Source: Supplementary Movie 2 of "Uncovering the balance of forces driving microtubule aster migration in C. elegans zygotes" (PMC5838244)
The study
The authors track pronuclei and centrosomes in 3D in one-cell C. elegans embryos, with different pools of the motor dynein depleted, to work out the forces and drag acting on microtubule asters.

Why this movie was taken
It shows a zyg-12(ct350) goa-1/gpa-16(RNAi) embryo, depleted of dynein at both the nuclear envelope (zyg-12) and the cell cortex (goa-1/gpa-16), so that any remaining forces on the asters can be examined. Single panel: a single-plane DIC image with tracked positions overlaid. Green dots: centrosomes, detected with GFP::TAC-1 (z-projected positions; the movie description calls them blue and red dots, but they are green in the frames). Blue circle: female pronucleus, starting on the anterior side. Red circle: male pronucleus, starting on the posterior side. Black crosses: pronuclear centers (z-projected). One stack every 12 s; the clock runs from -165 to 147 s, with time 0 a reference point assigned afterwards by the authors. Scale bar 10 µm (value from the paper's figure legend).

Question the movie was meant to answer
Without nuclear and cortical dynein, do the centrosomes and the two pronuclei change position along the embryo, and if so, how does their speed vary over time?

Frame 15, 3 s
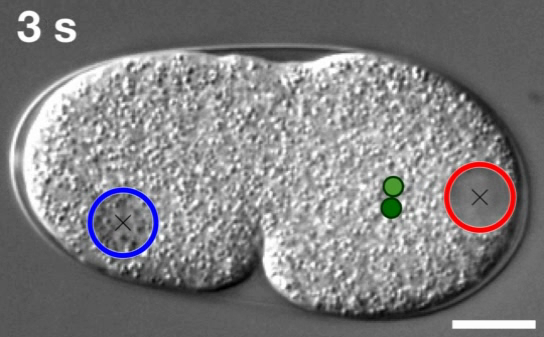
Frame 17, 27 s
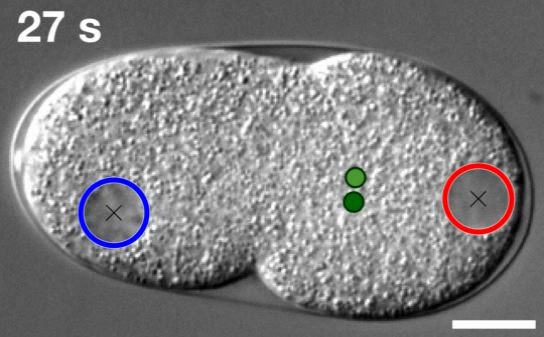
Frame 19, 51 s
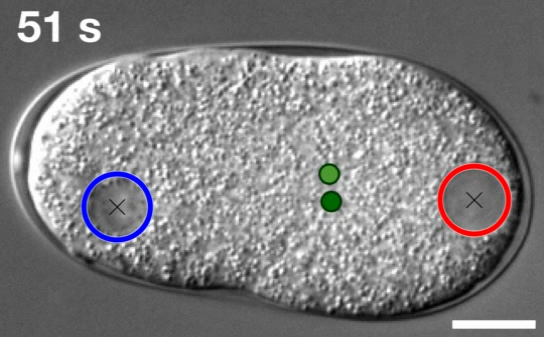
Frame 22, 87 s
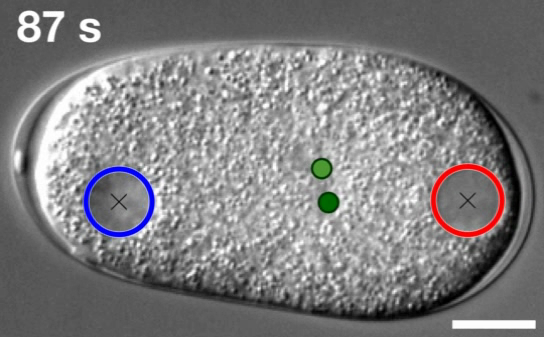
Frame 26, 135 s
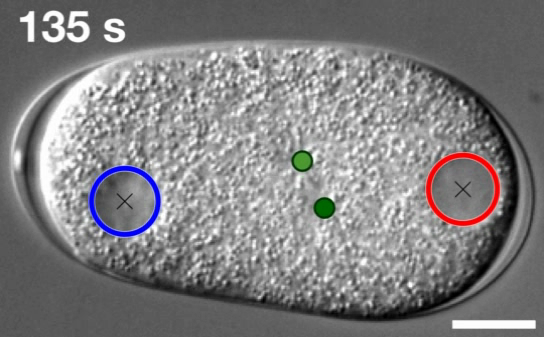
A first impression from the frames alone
Aster migration brakes within one 12 s interval, well short of the centre, as furrow closure and granule motion also end. Frames: the pair moves at about 7 µm/min up to 51 s, then at about 1.5-2 µm/min from 63 s, and hardly advances from 75 to 87 s. The last furrow trace disappears between 51 and 63 s, the anterior cortex is pulling off the eggshell, and the mid-anterior granules come nearly to rest at about the same time. Knowledge: a length-dependent pull against constant drag should give a gradual approach to the centre. Inference: an abrupt stop off-centre suggests a switch, such as a cell-cycle change in microtubules, contact of anterior microtubules with the cortex, loss of a flow that had been helping, or coupling to the change in cell shape.

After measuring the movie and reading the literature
Asters slow sharply while nearing the cell centre
In one worm embryo the pair of microtubule asters slows from about 11.5 to 1.5 micrometres per minute in two steps as it nears mid-cell, at about the time a temporary furrow disappears; the paper already plots and describes the slowing, and a matching sharp bend is obvious in only one of its eight plotted embryos.

What could not be tested comes first. There is no second movie of this genotype, the per-embryo data file was unavailable, and microtubules are not visible. Any cause is therefore inference from one embryo.

This embryo lacks dynein at the nuclear envelope and cortex, so the detached asters show what force remains. The first reader saw them brake within one 12 s interval, off-centre, as the furrow closed, and suggested a switch.

The brake is in the tracks. The midpoint moves at 7.4 µm/min between 39 and 51 s and 1.4 between 51 and 63 s. Both centrosomes slow, and the eggshell does not shift across this step. But speed had peaked at 11.6 and was falling from 27 s, and the pair does not stop: the midpoint creeps 2.5 µm more by 147 s. A possible frame shift between 63 and 75 s makes the near-stop less certain.

The evidence on sharpness is mixed. Smooth curves fail at 0.10 µm tracking noise and become plausible only near 0.20 µm; a kinked curve fits better, though its residuals are correlated. The kink may be real in this embryo.

Ending posterior of the centre is usual here: the eight-embryo average levels at 0.56. However, the bend comes at about 0.61, before that plateau. One of eight plotted traces, probably this embryo, bends obviously near 60 s; the others look smoother by eye.

The furrow fades gradually in the same window and the anterior cortex retracts about 1 µm. None of three other-genotype movies shows a brake locked to furrow loss, but pronuclear meeting confounds them. Granules in the anterior half appear to drift against the asters, weakly measured. The female pronucleus reverses direction at about 39 s, just before the brake, so the cytoplasm may not be still; relative to it the drop is larger, not smaller. Both pronuclei are still clear at 147 s, so completed envelope breakdown is not the trigger.

The paper states the slowing, plots every embryo, and shows mean centering force falling by about 54 s. Its review file explains slowing by length-dependent pull, as a review also describes.

I judge this ordinary end-of-centration slowing with an irregular step in one embryo, about 65% likely. What remains new is the step's sharpness and its coincidence with furrow loss, in one embryo.

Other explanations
1. Coupling to cell shape (furrow closing, anterior cortex retracting), about 10%. For: coincidence within about two frames, n = 1. Against: the cell edge moves ~1 µm in total, while aster travel per interval fell by ~1.2 µm, so simple transport is marginal at best; furrow closure is gradual; 0 of 3 other movies agree (confounded by meeting).
2. Anterior microtubules reaching the cortex, or a cell-cycle change in microtubules, about 12%. Untested here. Both pronuclei remain clear at 147 s, so completed envelope breakdown is not the trigger; other cell-cycle changes are open. The peer-review file argues microtubules can span the embryo in 50-70 s, which weakens a late first contact.
3. Loss of a helping flow, about 7%. Against: mid-anterior granules appear to drift towards and against the asters (weak). For: the detached female pronucleus drifts anteriorly until 39 s, -1.2 to -6.1 µm/min per interval, and reverses to +3.0 at 45 s, so bulk motion of some kind changes just before the brake. Relative to the female pronucleus the drop is even larger, 10.4 to 2.0, so common drift does not account for it.
4. Tracking or overlay artefact, about 6%. Against: both centrosomes slow together, eggshell steady across the step, no repeated frames. Raw GFP was not available, so not excluded.

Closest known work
PMC5838244 (opened): nearest; same embryo, probably the same plotted trace, sigmoid slowing reported. Left as new: only the within-12 s sharpness and its coincidence with furrow loss, n = 1. PMC7072840 (opened, passages): review; length-dependent pulling predicts sigmoidal migration curves (citing Kimura and Onami 2005, not opened), with changing microtubule growth rate as an untested alternative. PMC5552355 (opened, passages): centration by dynein organelle transport; no kink or furrow coupling in passages read. PMC10627822 (opened, passages): cytoplasmic pulling and centrosome spacing in enucleated embryos. PMC4966953 (opened, passages): forces behind cytoplasmic streaming; searched terms gave nothing on asters stopping.

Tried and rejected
Granule block matching: direction only, since correlations in the fast phase barely exceed the lag-8 null. Dust-spot drift check: matches hit the search limits, discarded, replaced by eggshell-edge registration with a positive control; only the anterior edge up to 63 s is usable. Cell-outline mask: left and right edges failed before 75 s, bottom notch trend kept. Bright/dark dot separation missing for frames 1-5, not needed here. Kink-versus-smooth choice: favours a kink, not decisive. My earlier wording that the halt simply is the plateau was too strong: the bend is short of it. Furrow timing in the other movies was judged by eye.

